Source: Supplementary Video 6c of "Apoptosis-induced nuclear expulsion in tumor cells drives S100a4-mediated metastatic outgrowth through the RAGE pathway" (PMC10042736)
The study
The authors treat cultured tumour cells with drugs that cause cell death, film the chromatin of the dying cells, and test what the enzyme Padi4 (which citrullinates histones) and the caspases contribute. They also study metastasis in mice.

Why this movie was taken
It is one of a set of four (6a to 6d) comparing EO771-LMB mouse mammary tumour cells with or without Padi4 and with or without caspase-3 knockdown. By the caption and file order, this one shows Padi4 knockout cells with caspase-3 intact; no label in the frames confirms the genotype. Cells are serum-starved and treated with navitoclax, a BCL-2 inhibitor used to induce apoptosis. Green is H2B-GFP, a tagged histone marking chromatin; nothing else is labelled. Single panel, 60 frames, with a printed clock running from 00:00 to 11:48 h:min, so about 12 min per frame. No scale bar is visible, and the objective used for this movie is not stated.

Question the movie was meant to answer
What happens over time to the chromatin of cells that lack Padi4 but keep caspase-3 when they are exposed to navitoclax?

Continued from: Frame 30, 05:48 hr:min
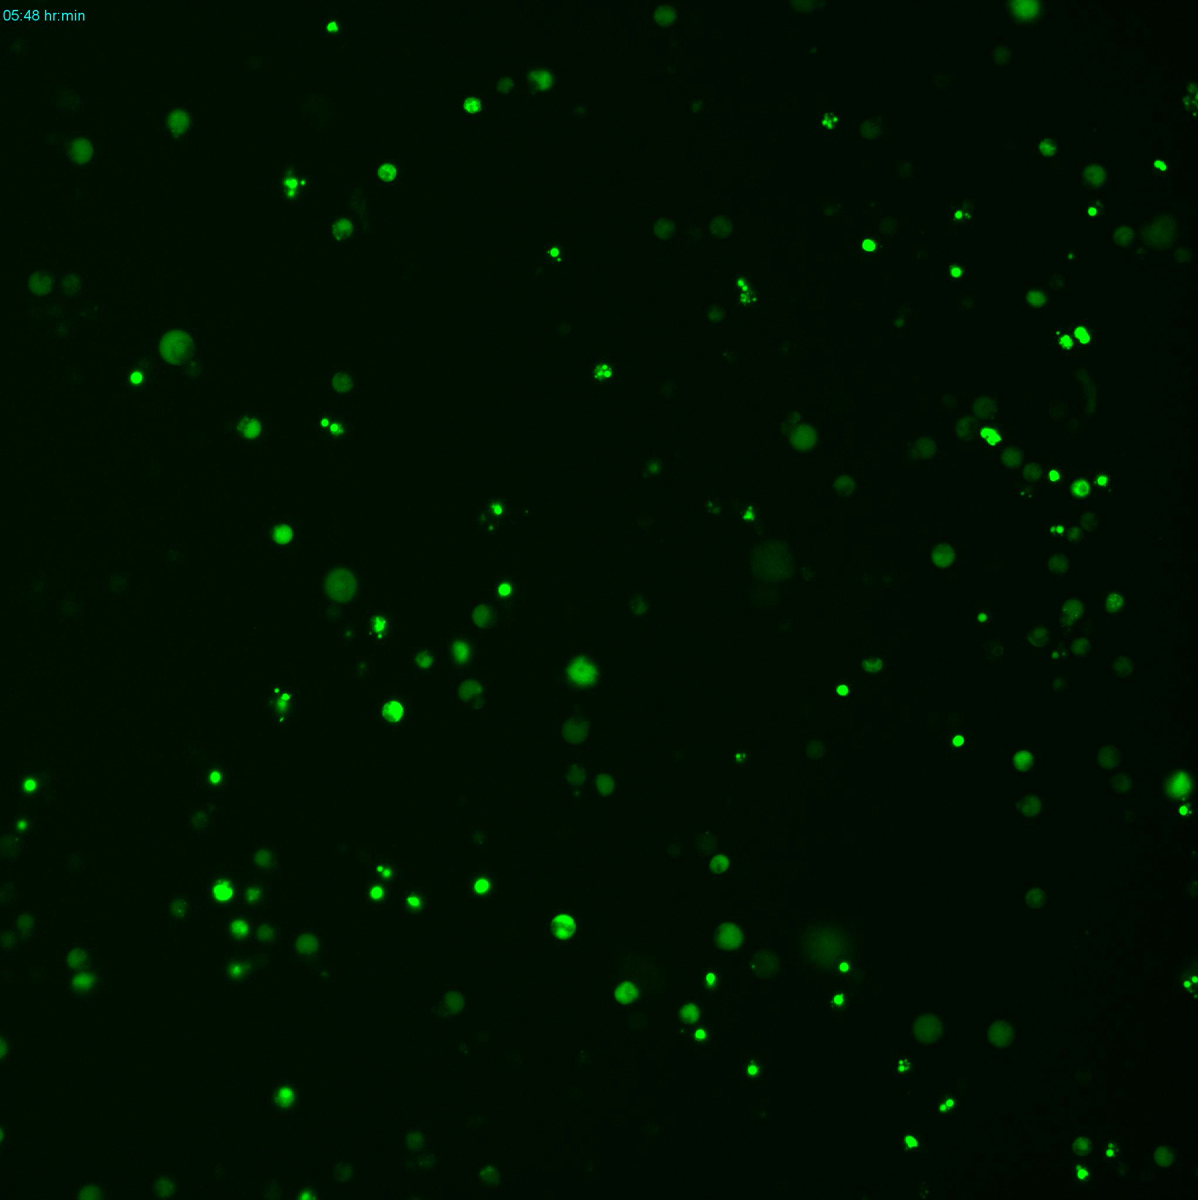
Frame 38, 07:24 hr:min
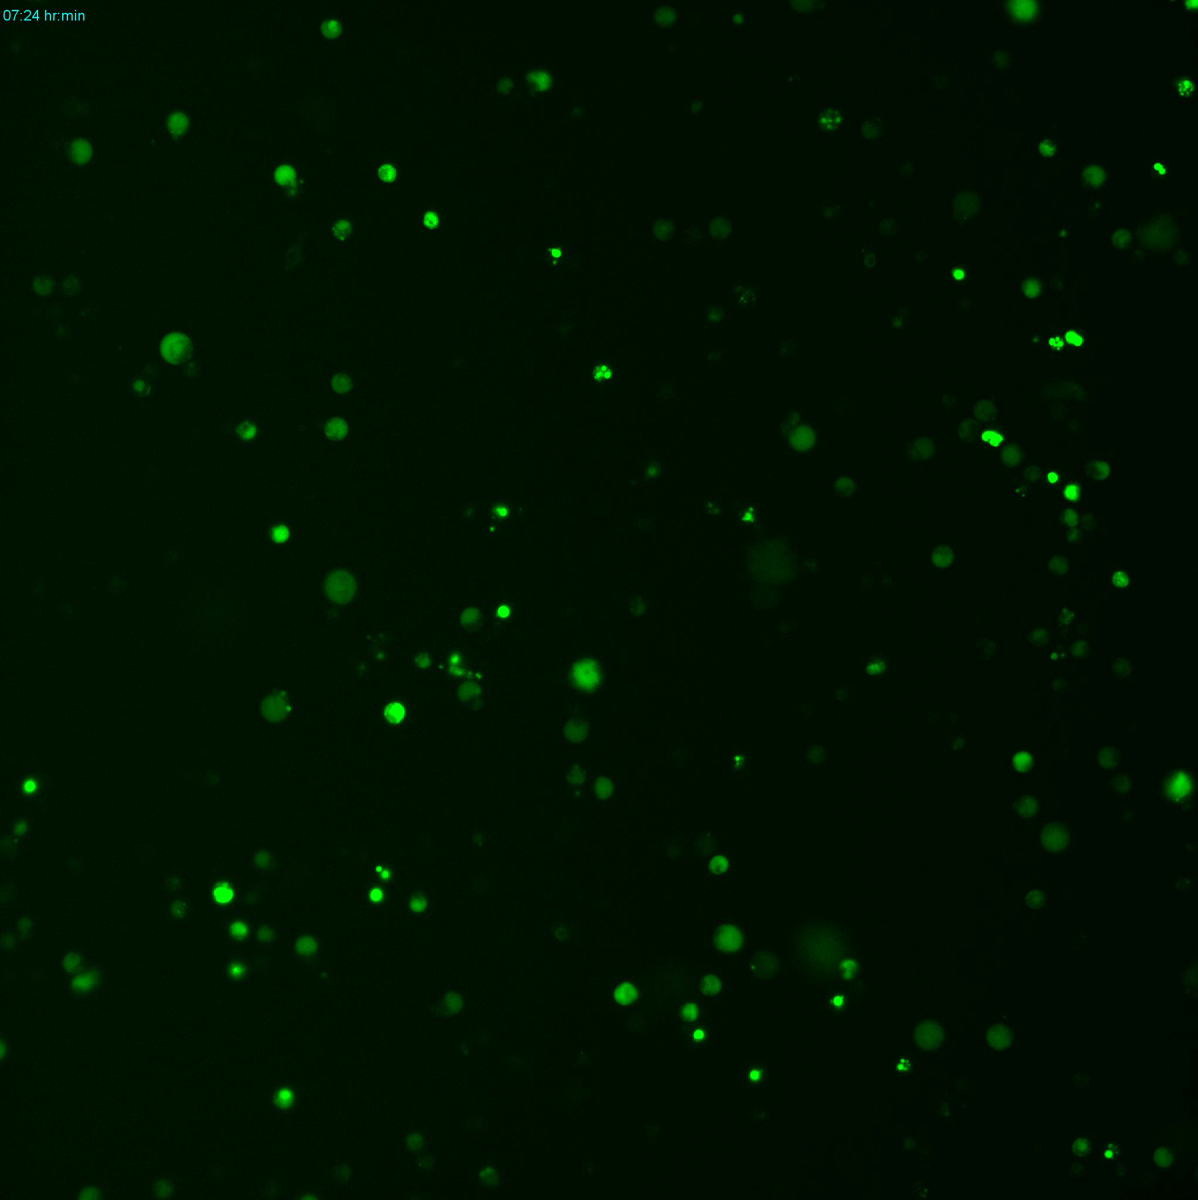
Chromatin dispersal is still consuming the condensed pool, and fragment packaging seems to affect what opens. At the left, a broken nucleus becomes a smooth disc by 06:24, yet a few compact pieces persist at its edge through 07:24. Those pieces may sit in separately sealed apoptotic bodies and escape the failure that loosens the main mass.

Dispersal also has a distinct loss step. Right of the upper centre, a pyknotic nucleus opens by 06:12 to nearly twice its width and holds its signal through 06:36; it has lost more than half of it by 06:48 and is a faint ring by 07:00, so H2B-GFP probably leaks after swelling. Left of the lower centre, a wide, unevenly dense nucleus holds its signal through 07:12 and has lost over nine tenths of it by 07:24, suggesting stalled loosening can end abruptly.

Apoptosis is not finished upstream: an oval body left of centre stays whole through 06:48 and is scattered pieces by 07:12. Long-lived discs elsewhere change little, so many remnants still retain chromatin.

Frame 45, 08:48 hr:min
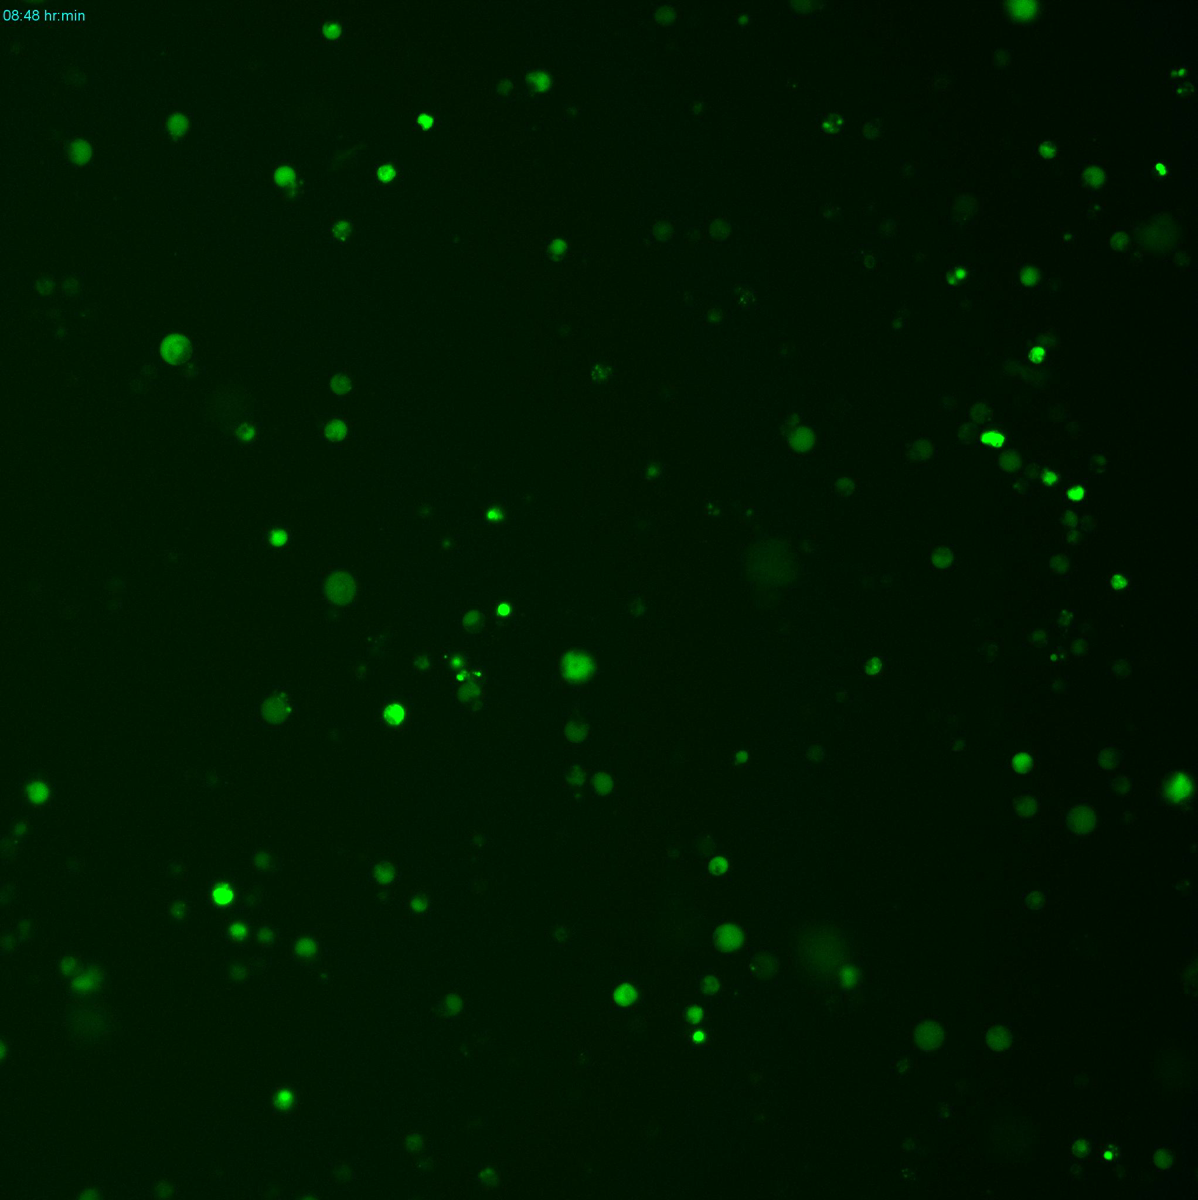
Chromatin dispersal continues in the few condensed cells left, and fragmented nuclei now show two outcomes. At the lower left, a pair of bright pieces is one wide disc by 07:36, consistent with merging in a shared space. By contrast, a tight fragment cluster above centre stays bright through 07:48 and by 08:00 is only a faint speckled remnant, its pieces dimmed without fusing. Those pieces are probably enclosed in separate apoptotic bodies that lose H2B-GFP individually; a cluster at centre right fades similarly. Separate packaging may therefore prevent mixing without always preventing loss, although the compact pieces beside the left disc still persist.

Several pyknotic nuclei near the bottom right go from bright to almost nothing within a frame, by 07:48 or 08:00, so dispersal or detachment can remove them. One compact nucleus at the upper left drifts away intact, showing that detachment is real.

I see no convincing fragmentation of mottled nuclei, and most older discs barely change: the population is nearing its endpoint.

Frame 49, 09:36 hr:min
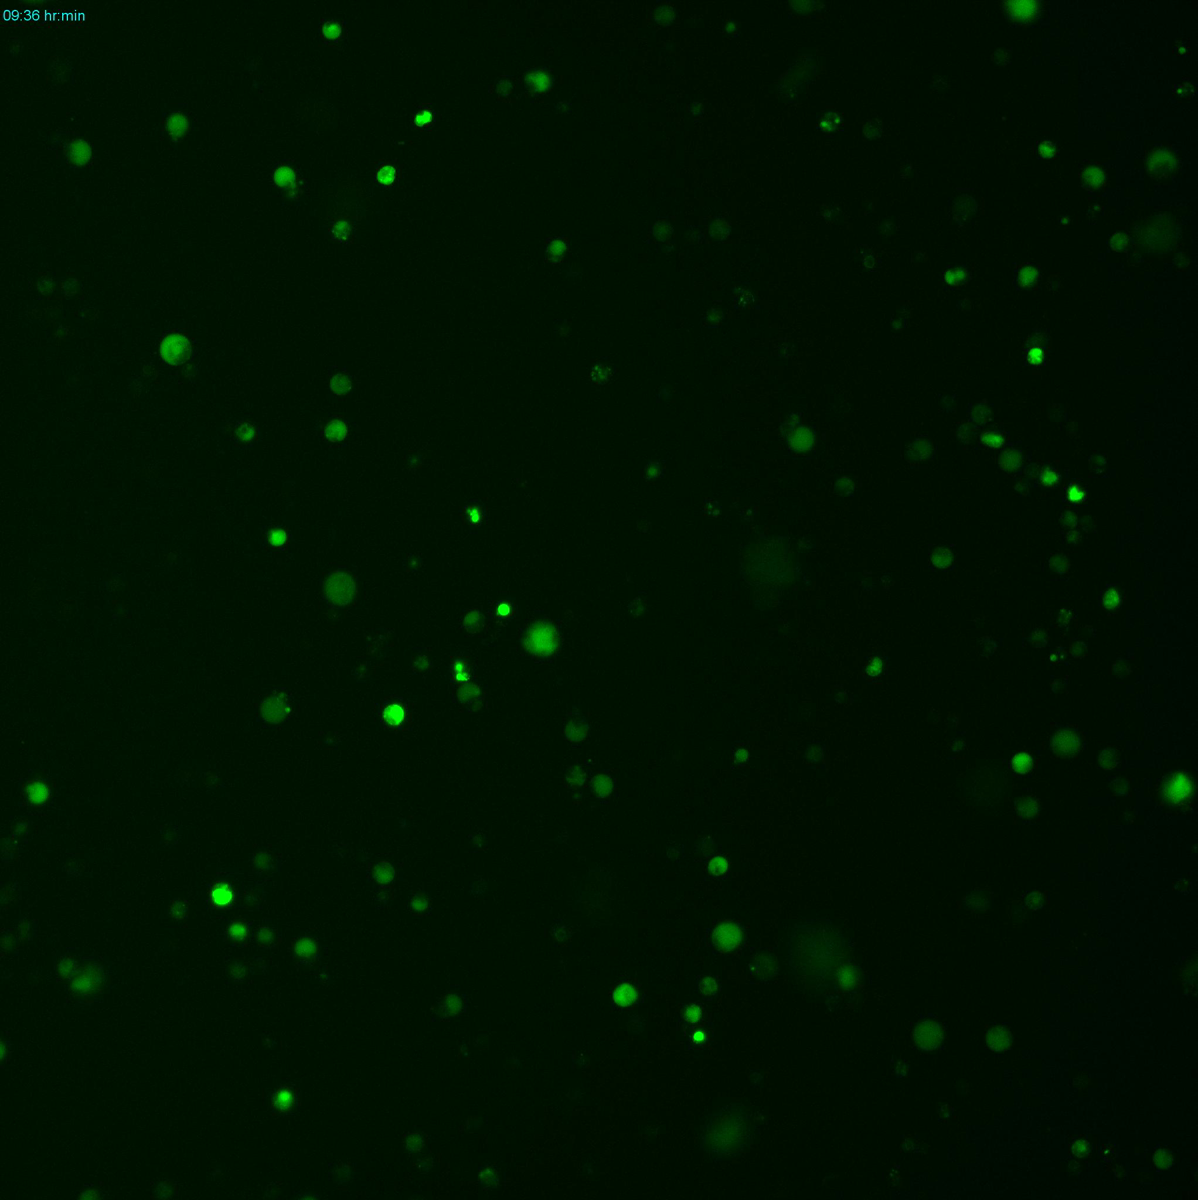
Chromatin dispersal has slowed to rare events because few condensed cells remain, but even long-lived pyknotic nuclei can still open. At the upper right, a small, very bright, bilobed nucleus stays compact through 09:12 and is a wide, unevenly filled disc by 09:24, so its dense DNA had not become permanently locked. A bright fragment at the lower right takes the other route: compact at 09:12, it shrinks and dims by 09:24 and is only a speck by 09:36. It probably lost H2B-GFP without swelling, since it faded in place over two frames rather than drifting off.

One wide disc at the right drifts some distance with its size and evenness unchanged, so the chromatin holds together as a body, probably within a remnant membrane or as a gel. Left of centre, scattered bright pieces draw together without fusing, consistent with loosely tethered apoptotic bodies. Several broad, blurred clouds appear or vanish within a frame, which favours out-of-focus floating cells over released chromatin. I see no new fragmentation, and most remnants are static.

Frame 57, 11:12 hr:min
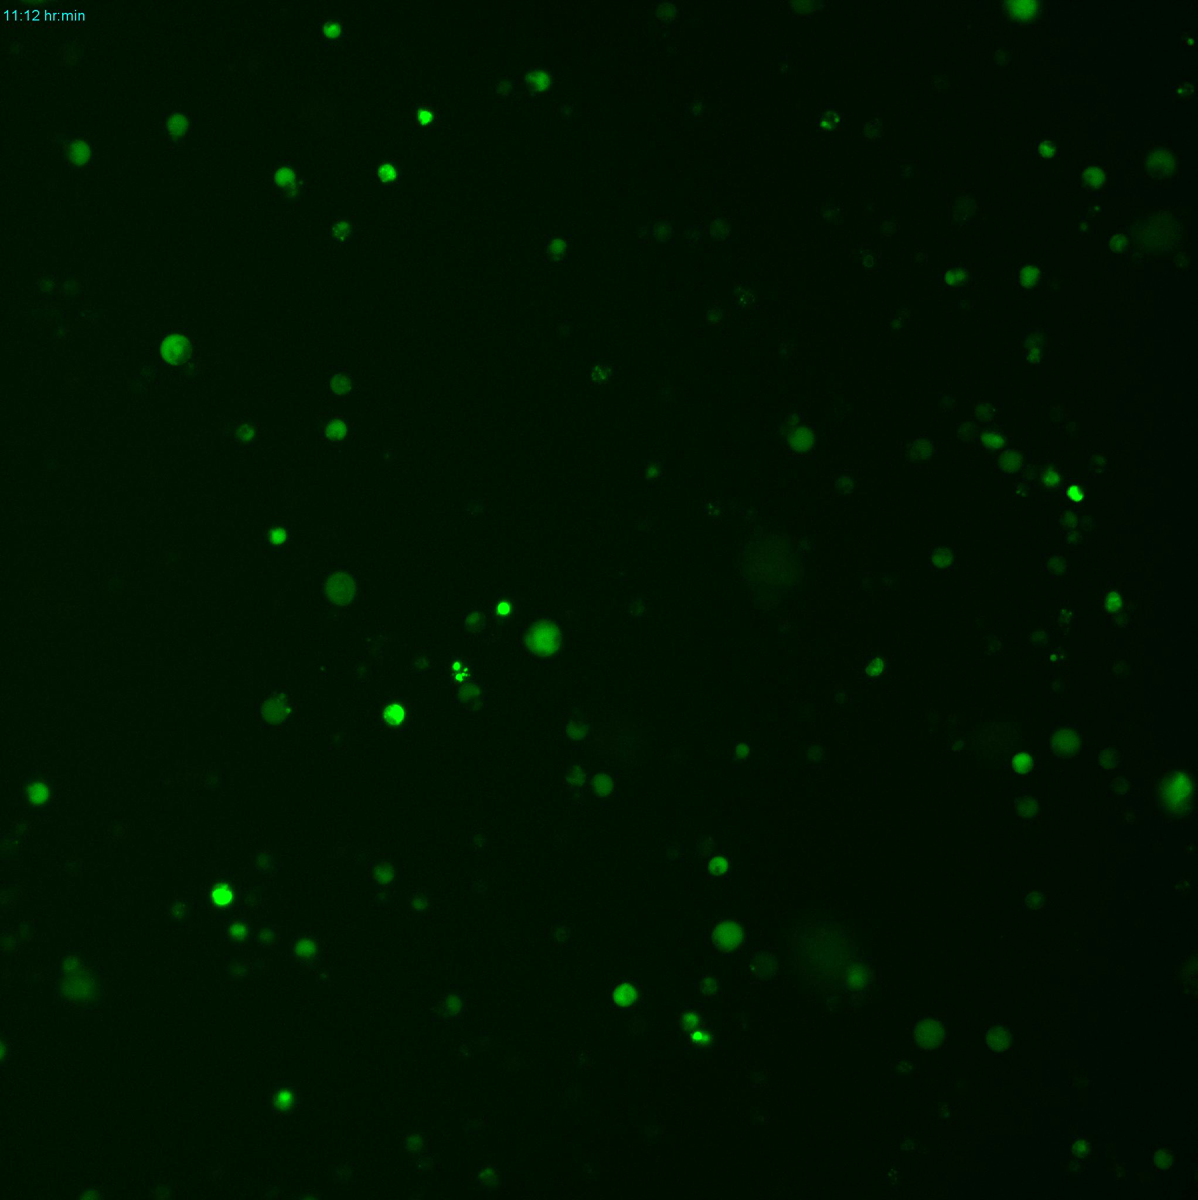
Chromatin dispersal is nearly exhausted, and the last condensed bodies now mostly lose their signal instead of forming lasting discs. Left of centre, a small bilobed pyknotic body stays bright through 10:24, falls to about a third of its signal by 10:36 with hardly any widening, and is barely visible by 10:48. It is the surviving part of a nucleus that broke up at 04:00, so its chromatin stayed dense for over six hours after fragmentation. Its membrane may have failed too completely, or its DNA been cut too finely, to hold a swollen remnant. At the upper right, a bright nucleus stays compact through 10:48, then dims sharply by 11:00.

Just below and left of centre, the pieces that had drawn together by 09:36 move apart again. They were separate before they gathered, so this is a loosely tethered cluster rearranging and not fresh splitting or a new cell entering apoptosis. Further down, a compact body shows a smaller second lobe from 10:48, which could be late splitting or rotation.

A blurred cloud crosses steadily from the bottom toward the upper left, confirming that this one is a floating cell, not released chromatin. Most discs and the remaining pyknotic nuclei are unchanged.

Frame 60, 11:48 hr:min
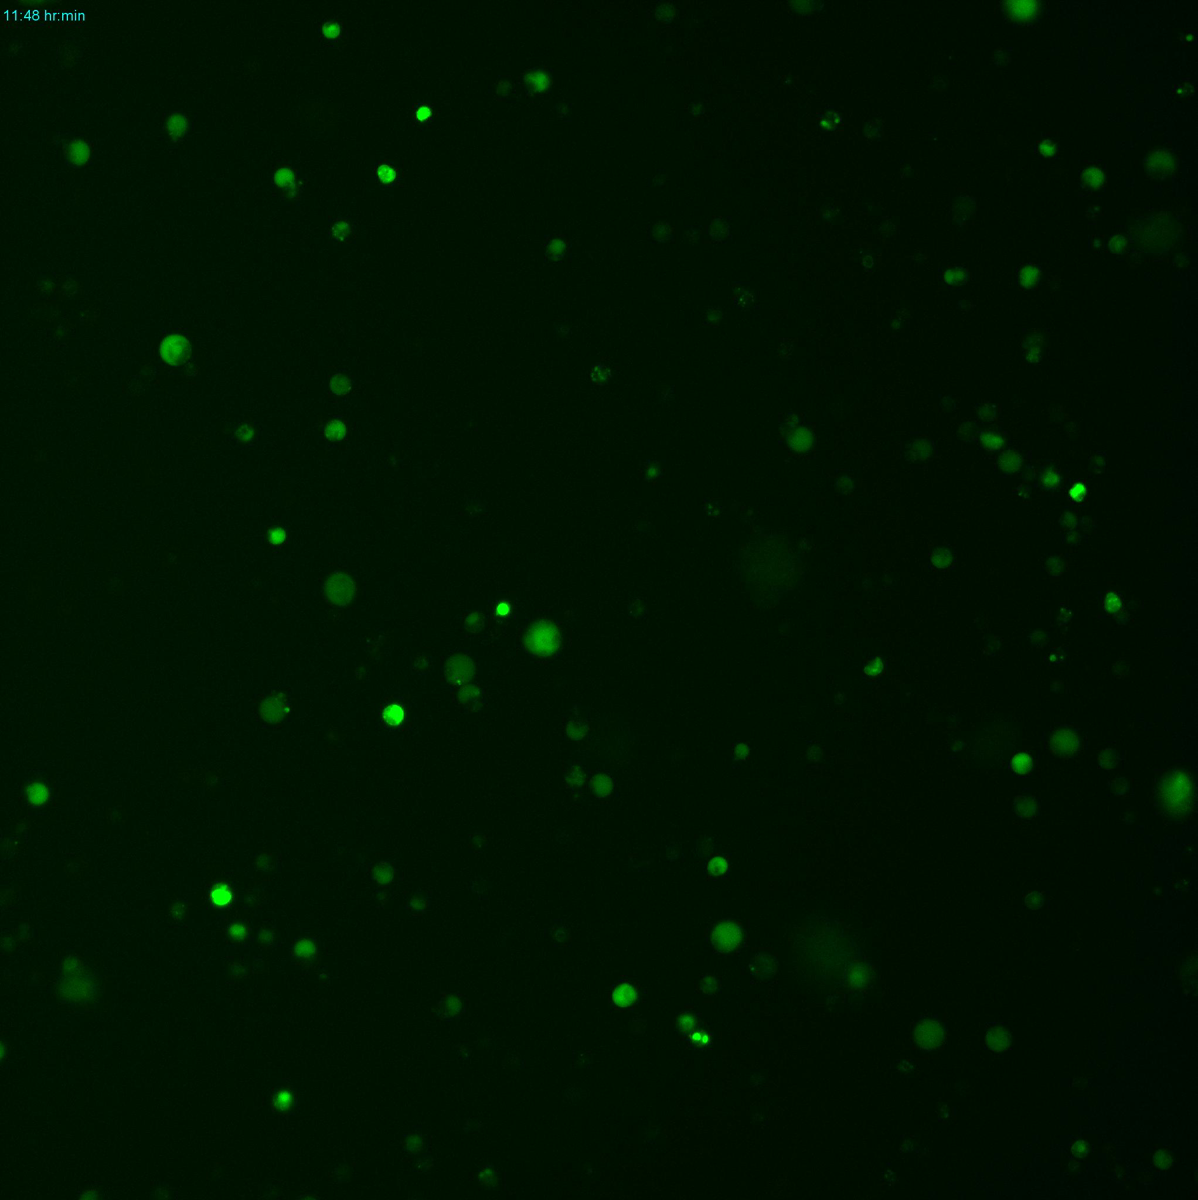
Chromatin dispersal finishes with one clear event, and it begins from fragments. Left of centre, the cluster of loosely tethered compact pieces gains a dim, diffuse body beside its remaining pieces by 11:24. By 11:36 it is a wide, even disc with one bright speck at its edge, and it stays so at 11:48. Most pieces therefore probably shared one cell body and loosened together as it swelled, while the speck may sit in a sealed bleb. Near the bottom, the two-lobed compact body resolves into two bright dots, which could be late splitting or rotation.

Other discs and pyknotic nuclei hardly change. The population ends as discs, faint remnants and a minority of still compact nuclei: of roughly 200 bright bodies at 00:00, about 25 are left. If the genotype is as captioned, navitoclax-treated cells without Padi4 condense and fragment, then most disperse their chromatin abruptly, as contained swelling or as outright loss of signal. Whether Padi4 alters its speed or extent needs the companion movies.

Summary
Navitoclax frees BAX and BAK by blocking BCL-2 proteins, and in other cells the resulting caspase-3 activity condenses and fragments chromatin. H2B-GFP shows only the chromatin part of this chain.

At 00:00 most nuclei are rounded and mottled, with some already condensed or broken. Over the next hour many become rings, crescents or clusters of pieces, each cell on its own schedule. Two probable divisions finish by 00:24. From about 00:36, condensed or fragmented nuclei open abruptly into dim discs, often within one 12-minute step. This opening is frequent between 01:00 and 06:00, while many other nuclei shrink to small pyknotic bodies, most abundant around 02:00 to 03:12. By 07:24 discs and faint remnants dominate. By 11:48 about 25 bright bodies remain of roughly 200. Some discs last for hours, while others fade.

The order suggests apoptosis followed by secondary lysis: the membrane probably fails, chromatin loosens in a swollen remnant, and H2B-GFP sometimes leaks. Membranes and caspase activity were not visible.

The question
If the genotype is as captioned, chromatin lacking Padi4 but exposed to intact caspase-3 condenses and fragments (00:12 to 00:48), then usually opens into a contained disc or fades (01:12 to 07:24; endpoint 11:48). Clear individual openings appear at 00:36, 05:48, 09:24 and 11:36. Many discs are only about as wide as the starting nuclei, and a minority are clearly wider, so much of the expansion is relative to the condensed stage. I saw no convincing burst of chromatin far beyond the cell.

The movie answers the descriptive question clearly, and the companions give it a contrast. In 6a (Padi4 and caspase-3 both intact by caption) the chromatin bodies grow: the area they cover about doubles within two and a half hours and stays large. Here that area falls steadily to about a third. In 6d (both lost) most bright bodies persist, about 60% at 11:48 against 12% here. This fits a role for Padi4 in chromatin expansion, as related work reports for nuclear expulsion in apoptotic tumour cells (PMC12317086), and for caspase-3 in breakdown. It is one field per genotype, with different cell density, brightness and floating cells, so the size of either effect cannot be taken from it.

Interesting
1. Separate fragments merge into one disc (02:48 to 03:00; 11:12 to 11:36), while a few pieces at a disc's edge stay compact from 06:24 to the end. Pieces probably share one cell body unless sealed in apoptotic bodies. The merging is fairly certain, the packaging a guess. Film with membrane and DNA dyes plus propidium iodide.

2. Opening and loss are separable. One nucleus opens at 06:12, holds its signal to 06:36 and is a faint ring by 07:00; another stays partly open for three hours, then loses over nine tenths of its signal between 07:12 and 07:24; the disc formed at 05:48 keeps its signal to the end. Membrane integrity or DNA cutting may differ. I am confident of the difference, though drift out of focus may contribute in others. In HeLa cells CAD limits nucleosome release (PMC4649531), so pair an entry dye with end-labelling of cut DNA, then inhibit CAD.

3. Close neighbours open at different times (02:00 to 03:00), one bilobed nucleus resists from at least 02:36 to 09:12, and a few stay compact to the end. This suggests an internal timer, such as energy reserve or the membrane-rupture protein NINJ1, which permeabilises cells in secondary necrosis (PMC10657445). The asynchrony is clear; the cause is speculative. Add ATP and caspase-3 reporters, and delete NINJ1.

